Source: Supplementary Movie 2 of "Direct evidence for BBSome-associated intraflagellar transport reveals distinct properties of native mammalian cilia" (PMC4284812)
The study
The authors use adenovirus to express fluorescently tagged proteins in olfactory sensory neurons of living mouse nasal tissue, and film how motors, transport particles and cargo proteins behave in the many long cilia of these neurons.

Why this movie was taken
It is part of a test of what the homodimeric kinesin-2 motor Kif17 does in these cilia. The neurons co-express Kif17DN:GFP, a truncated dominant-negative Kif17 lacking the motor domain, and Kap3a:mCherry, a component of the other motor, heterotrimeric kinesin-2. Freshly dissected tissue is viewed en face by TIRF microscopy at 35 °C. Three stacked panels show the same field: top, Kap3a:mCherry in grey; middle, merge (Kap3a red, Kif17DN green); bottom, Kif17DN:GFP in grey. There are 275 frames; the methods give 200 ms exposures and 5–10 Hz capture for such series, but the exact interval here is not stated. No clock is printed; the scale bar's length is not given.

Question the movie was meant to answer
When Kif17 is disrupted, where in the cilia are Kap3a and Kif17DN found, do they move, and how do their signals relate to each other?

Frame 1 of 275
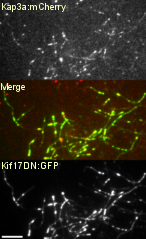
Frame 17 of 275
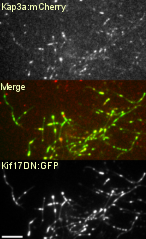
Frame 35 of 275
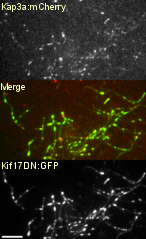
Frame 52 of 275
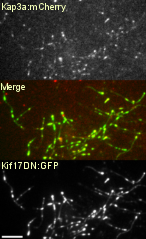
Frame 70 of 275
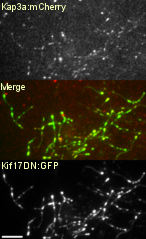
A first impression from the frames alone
Traffic is almost one-way on each cilium, with no clear returning beads. Kif17DN beads, usually with Kap3a, follow one another in a single direction on each clear shaft and stop at rounded ends or bends. I could not follow a discrete bead back from an end. IFT normally includes dynein-2 return, so return trains may be too dim, too dispersed or rare, or these two proteins may leave trains at the end and diffuse back. It is also possible that Kif17DN impairs turnaround. The pattern is seen; each cause is inference.

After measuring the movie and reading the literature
Motor beads in cilia run one way only
In one movie of smell-neuron cilia carrying a headless form of the motor Kif17, bright beads of that protein and of Kap3a, part of the other motor, ran one way on all 15 shafts that carried traffic, while Kap3a alone ran both ways on 2 of 3 shafts in another movie; whether the headless motor causes the difference is untested.

Two tests that would settle the cause cannot be run on these files: Kap3a in the same colour without Kif17DN, and a dynein or train label with it. What follows is about one movie.

Olfactory cilia carry transport trains out to the tip and back. These cells also make Kif17DN, a Kif17 without its motor domain, and the reader saw beads going only one way. That is right. Of 16 traced paths 15 carried traffic, and on all 15 the tracked beads shared one direction: 73 Kif17DN tracks and 0 opposite, 49 Kap3a tracks and 0 opposite. Drift is over ten times slower than the beads.

An absence counts only if a return would be seen. Artificial returning beads at 35% of the strongest forward bead were found in 24 of 24 GFP trials and 19 of 24 mCherry trials; at 20%, in 19 and 10. Kap3a:GFP in another movie, at equal or worse signal-to-noise, still shows both directions on two of three paths. So bright returns are missing here, while dim ones are not excluded: two faint opposite streaks appear under strong contrast.

Some measurements weaken the contrast. The third Kap3a control path is one-way. Only 6 of 12 control paths score two-way, and the tracker calls dynein paths one-way although their kymographs show both slopes. A single one-way path therefore means little; 15 of 15 means more.

The paper plots the pattern. In Fig. 3o Kif17DN and Kap3a tracks climb to the tip with only faint opposite streaks, while Fig. 3j shows Kap3a alone going both ways. The passages I read do not compare them.

At one end of twelve, both signals rise on arrival and then fade with no bright bead leaving, and the shafts hold GFP between beads. That fits dispersed return. Yet four ends filled, three faded and five held steady, and diffusion, focus and local bleaching were not measured. Dispersed return is thus an inference at about even odds, ahead of dim return trains. It is the known behaviour of kinesin-II in Chlamydomonas, and the paper showing it contrasts it with mammalian olfactory cilia.

Seen: one-way bright traffic in this movie. Inferred: the return route. Untested: whether Kif17DN causes it. The novel reading, that Kif17DN takes away Kap3a's train-borne return, is not excluded but rests on three control paths and one figure kymograph, in a different colour.

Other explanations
1. CAUSE: Kif17DN alters Kap3a's return (e.g. by occupying train sites or blocking reloading at the tip). About 28%; untested; compatible with the best explanation. For: Kap3a:GFP alone returns at similar brightness (Fig. 3j; Movie 1, 2 of 3 paths), and such returns survive at mCherry-like noise. Against: one Kap3a control path is one-way (0/6, noise-matched 0/7, 0/5, 1/6); only 3 control paths; different fluorophore, animal and cell; IFT88 (2 of 3) and Dync2li1 (2 of 2) paths also score one-way by this tracker, so a one-way score on a single path occurs without Kif17DN.
2. ROUTE: returns ride trains with too few labelled copies to see. About 30%. For: faint streaks in P3, P4 and Fig. 3o; mCherry sensitivity only 10/24 at 20%. Against: GFP 19/24 at 20%.
3. ROUTE: no return in this window because material is held at tips, or all retrograde IFT is blocked. About 15%; block alone about 5%. For: 4 of 12 ends fill. Against: 3 fall, 5 are steady, supply continues. No train or dynein label.
4. Drift, splicing, saturation or wrong tracing: under 2%.

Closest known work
Nearest paper opened: PMC5662288 (passages read). In Chlamydomonas, KAP-GFP moves mainly outward, return traces are infrequent, and kinesin-II leaves trains at the tip and diffuses back. Same: one-way KAP tracks. Differs: no dominant negative and no homodimeric partner; its authors contrast this with retrograde kinesin-II transport in other cilia, citing the source paper. 
PMC4284812 (source, passages and Fig. 3 opened): plots the one-way kymograph (Fig. 3o) without comment in the passages read. 
PMC5808637 (passages read): Arl3/RP2 place GFP-Kif17 at mammalian tips; no return measurement for Kif17DN in those passages. 
PMC10200814 and PMC11043347 (abstracts only): KIF17/IFT-B accumulation after WDR31 loss with RP-2/ELMD-1; motor entry in C. elegans. 
Left as new: a count over 15 paths with a detection limit, and the contrast with Kap3a alone. The one-way pattern itself is not new.

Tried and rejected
Clipped maximum-line score: ratios near 1 even on visibly one-way controls, so it does not separate the groups and was dropped as a comparison; a check uses the same score only against its own uninjected baseline. Window-Radon fractions gave 0.01-0.06 'reverse' on resolvable paths, partly leakage from bright tracks. A check returned nothing and a check crashed; rerun as 29 and 30. The noise-match test crashed and was run in a check. My first version wrongly said Dync2li1 gave too few tracks; it gave 9, all one direction per path, and is now counted. Movies 4 and 5 were opened but not measured. Searches 26-28, 33-35, 38 and 40 showed no paper measuring Kap3 return under Kif17DN.

